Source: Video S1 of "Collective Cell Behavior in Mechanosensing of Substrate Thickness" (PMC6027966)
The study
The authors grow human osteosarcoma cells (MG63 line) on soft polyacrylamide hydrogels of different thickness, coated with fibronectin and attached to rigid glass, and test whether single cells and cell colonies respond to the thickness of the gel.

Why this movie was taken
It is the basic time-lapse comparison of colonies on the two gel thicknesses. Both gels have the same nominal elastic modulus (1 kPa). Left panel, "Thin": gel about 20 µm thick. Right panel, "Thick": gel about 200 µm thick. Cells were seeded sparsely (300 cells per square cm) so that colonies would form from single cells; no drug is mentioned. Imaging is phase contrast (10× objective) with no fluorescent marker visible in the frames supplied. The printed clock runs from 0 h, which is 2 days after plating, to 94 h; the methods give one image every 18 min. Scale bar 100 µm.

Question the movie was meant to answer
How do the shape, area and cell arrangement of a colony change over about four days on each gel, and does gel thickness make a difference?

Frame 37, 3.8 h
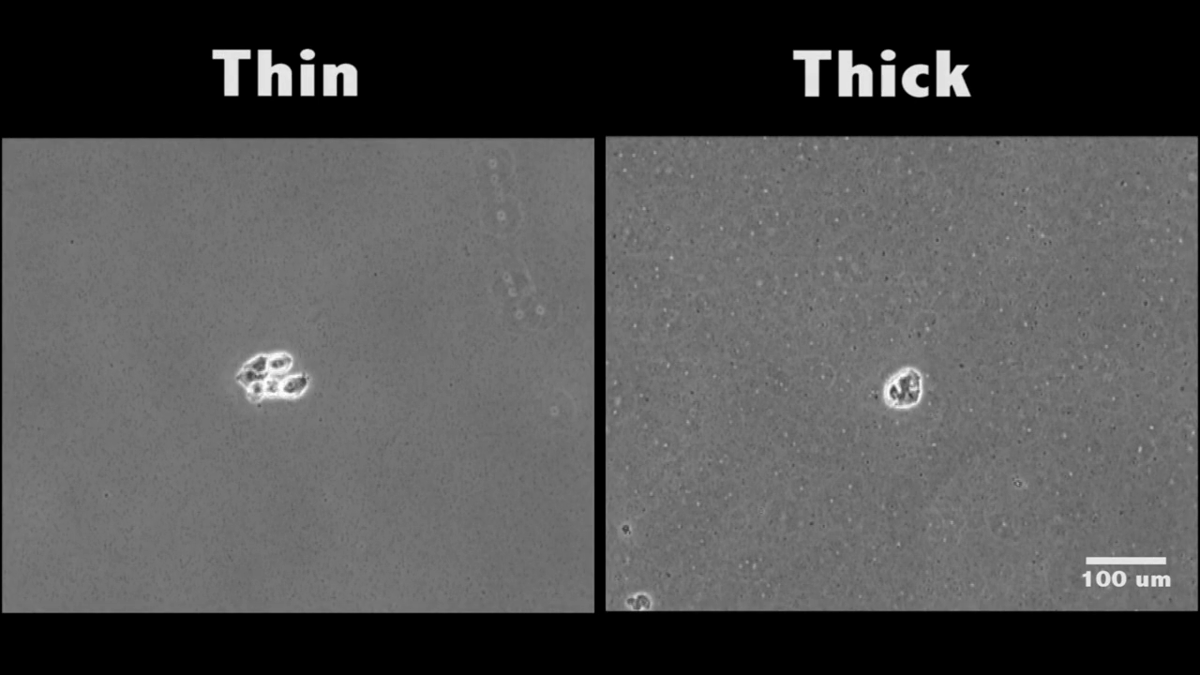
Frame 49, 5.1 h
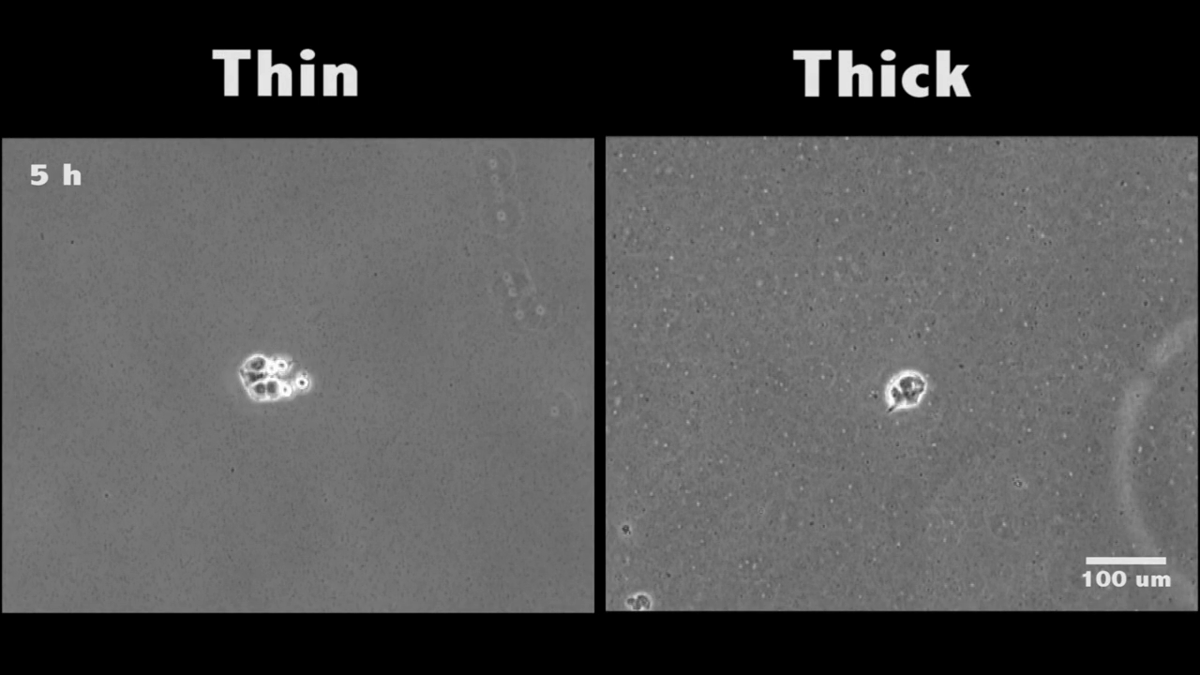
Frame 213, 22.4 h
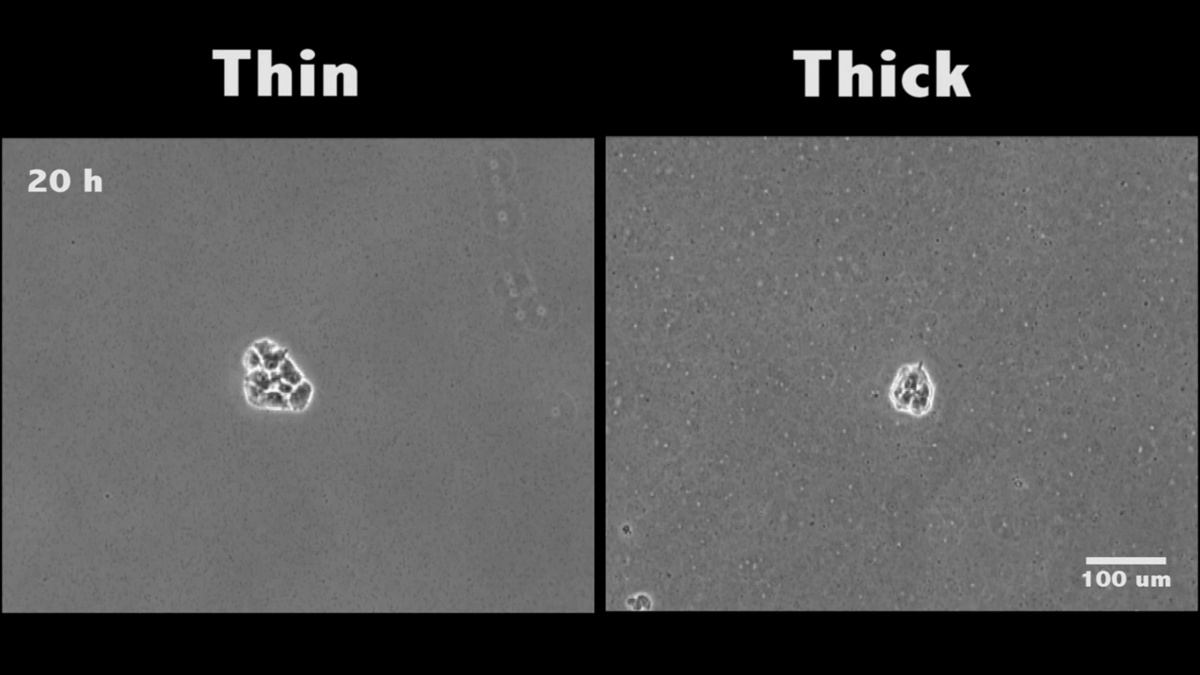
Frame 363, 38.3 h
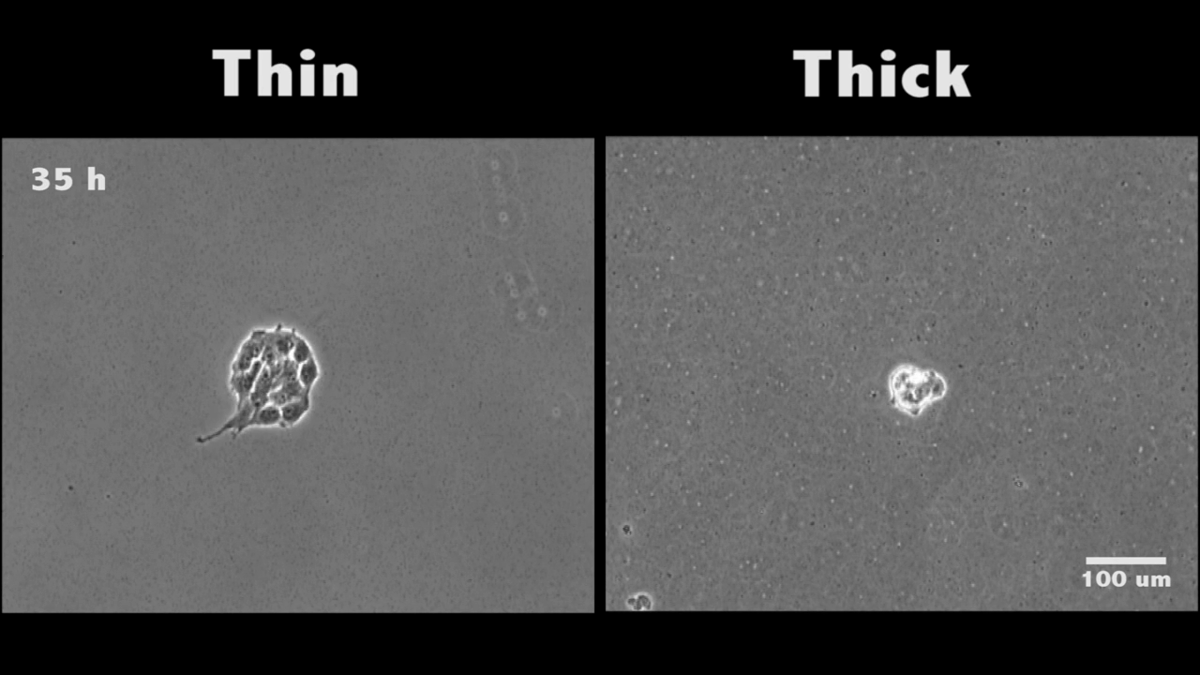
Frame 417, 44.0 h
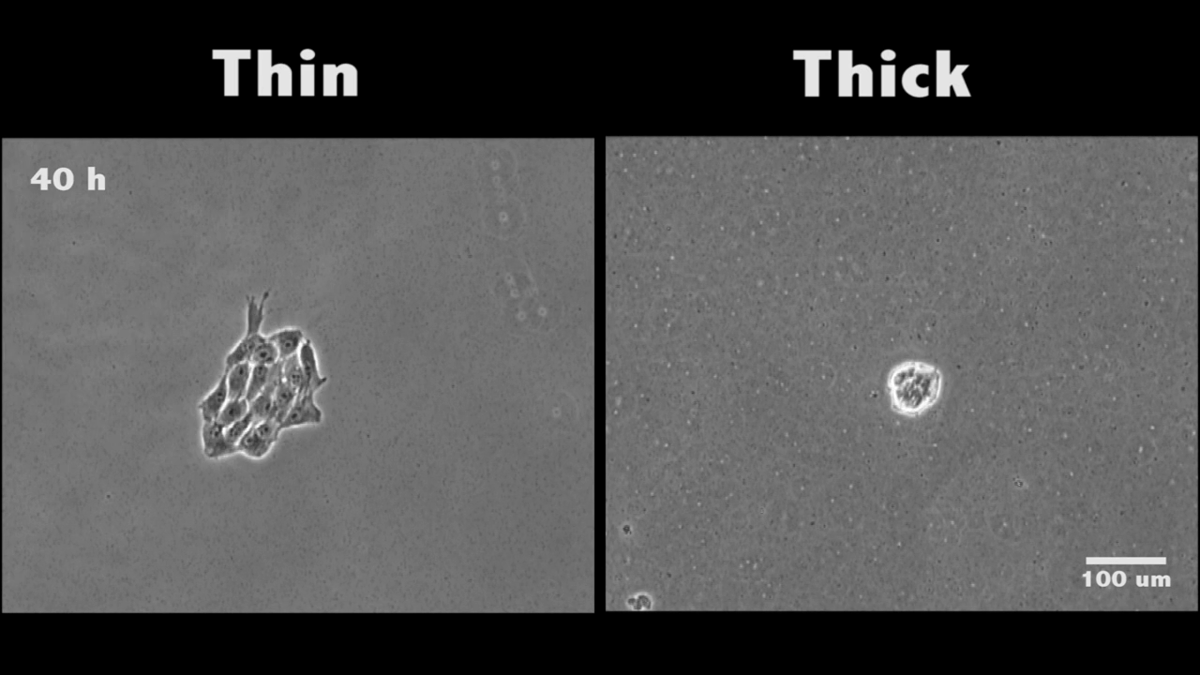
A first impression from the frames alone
Divisions stay in loose bursts over about four rounds, with near doubling across each later burst. Frames: rounded, bright-edged cells replaced by pairs of flattened cells cluster near 3-5, 27-34, 54-59 and 76-78.5 h. Counts of about 5 to 8, 10 to 17, 20 to 33 and 33 to 55 suggest that much of the colony takes part each time. Established: sister cells share cycle lengths, but clones usually desynchronise within a few generations. Inference: this is residual clonal synchrony, or synchrony renewed by shared mechanics or signals. The last burst looks at least as tight as the 27-34 h one, which pure decay would not predict. Some divisions fall between bursts (near 22 and 50-52 h), and clock steps limit timing.

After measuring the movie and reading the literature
Cancer-cell colonies divide in daily waves
In two of two scorable colonies of bone-cancer cells on thin soft gel, divisions stayed grouped in waves about a day apart (four waves in one colony, three in the other), as is already known for families of related cells.

Two tests that would settle the cause were not run: full lineages, and a comparison of neighbours with equally related distant cells. What follows establishes a pattern, not a mechanism.

Colonies in this study were seeded to grow from single cells. I separated the repeated video frames into 305 distinct images and read the thin-gel colony throughout. Of about 61 divisions, 57 fall in four waves: 3 near 4 h, 9 around 29 h, 16 around 55 h and 29 around 77 h, with 16.5, 13.4 and 11.4 h of silence between them. Each later wave involves nearly every cell. Random timing at the same growth rate never gave so strong a rhythm in 5,000 simulations, although the longest gap alone is unremarkable (p = 0.11). The bright-pixel fraction rises and falls with the waves. The waves are wider than first described.

The one other colony that could be scored, mmc3, shows the same thing: 31 divisions in three waves, with 14.6 h of silence. Thick-gel colonies hide their mitoses and cannot be compared.

Inherited timing in a clone is the simplest explanation. Simulated families of non-interacting cells keep this rhythm if cycle lengths vary modestly and relatives share part of the variation; those values were assumed, not measured. Cancer cells do share cycle lengths out to second cousins (PMC7018508).

Two results sit badly with simple decay. The fourth wave packs 20 of 29 divisions into 4 h, and the waves appear to tighten (SD 4.4, 3.5, 2.9 h), which simulated clones reproduce in at most 1.5% of runs. But if the four divisions at 89-92 h belong to the fourth wave its SD becomes 5.2 h, and dropping two early divisions makes the second wave the tightest. The second colony does not tighten. I put cell-to-cell renewal at 10%.

A shared daily cue is not excluded. The period is close to 24 h and the two colonies' overall phases differ by only about 3 h, less than single rounds suggest. A disturbance at 74 h in the thick panel comes after the fourth wave had begun.

The source paper plots no division timing in Figs 1, 4, S4B or S5 or in its searched text and supplement. Single-cell-derived bone-marrow stromal colonies already show mitotic avalanches and stepped growth (PMC13473582). This is a real, once-repeated observation and a new case of a known kind.

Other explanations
1. Random timing. For: 4 of 61 divisions fall outside the rounds and each round is broad; the longest-gap test in the main movie is not significant (p = 0.11). Against: R test, 0 of 5,000 and p = 0.0004. About 1%.

2. Synchrony renewed by coupling between neighbours. For: the dense core of round D and the face-value narrowing, both rare in uncoupled clones at CV 0.12 or more. Against: narrowing depends on assigning a few divisions and is absent in mmc3; the neighbour test was not run. About 10%.

3. Shared daily cue (temperature, handling) or circadian gating. For: period near 24 h; a brief brightness change in the THICK panel at 73.5-74.6 h; the average phase of the two colonies differs by only about 3 h, less than the 5 h (round B medians, 29.8 vs 34.9 h) and 6.6 h (round A medians, 4.7 vs 11.3 h) suggested by comparing single rounds. Against: round D had begun by 70.3 h, no comparable thin-panel brightness change was seen then, and no event precedes B or C. Two colonies cannot settle this, and it is not known whether they were filmed in the same run. About 13%.

4. Video artefact. Repeats are the ordinary 2-3 copies of each image; metaphase plates and daughter pairs are visible. About 1%.

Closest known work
PMC13473582 (opened; synchronization section read): 32 single-cell-derived human bone-marrow stromal colonies lineage-traced through seven generations. Stepped growth curves, 'avalanches' of mitoses, stronger in early generations and expected to fade; more synchrony than an uncorrelated branching model, attributed to correlated division times; the authors consider cell contact and density unlikely because sisters are about 0.43 mm apart. Same: multi-generation waves in colonies, roughly 20-24 h cycle. Differs: primary cells with lineages; here a cancer line in touching colonies on soft gel. Left as new: only the example in MG63 colonies on thin gel (2 colonies), and an unproven hint that a late wave is not looser.

PMC7018508 (opened, passages): neuroblastoma and mouse stem-cell cycle lengths correlate out to second cousins, which supplies the mechanism. Colony waves are not described in the passages read.

Not opened, listings only: PMC12271079, PMC10313040 (desynchronisation), PMC10135823 and PMC5944076 (circadian). One MG63/osteosarcoma search found no report of division waves; this is not exhaustive.

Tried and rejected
- Bright-pixel count as a mitosis detector: also rises with edge halos, so used only as a check.
- Thick-panel log: mitoses not resolvable.
- Longest gap as the statistic: p = 0.11 in the main movie, 0.008 in mmc3.
- Narrowing as proof of renewed synchrony: rare in simulated clones even with matched windows, but removed by reassigning a few divisions and absent in mmc3.
- Phase lag of mmc3 as evidence against a shared cue: 5-6.6 h between single rounds but only about 3 h overall, so weakened.
- Not done: lineage tracing, neighbour-versus-relative comparison, blind second scoring, scoring of mmc7.

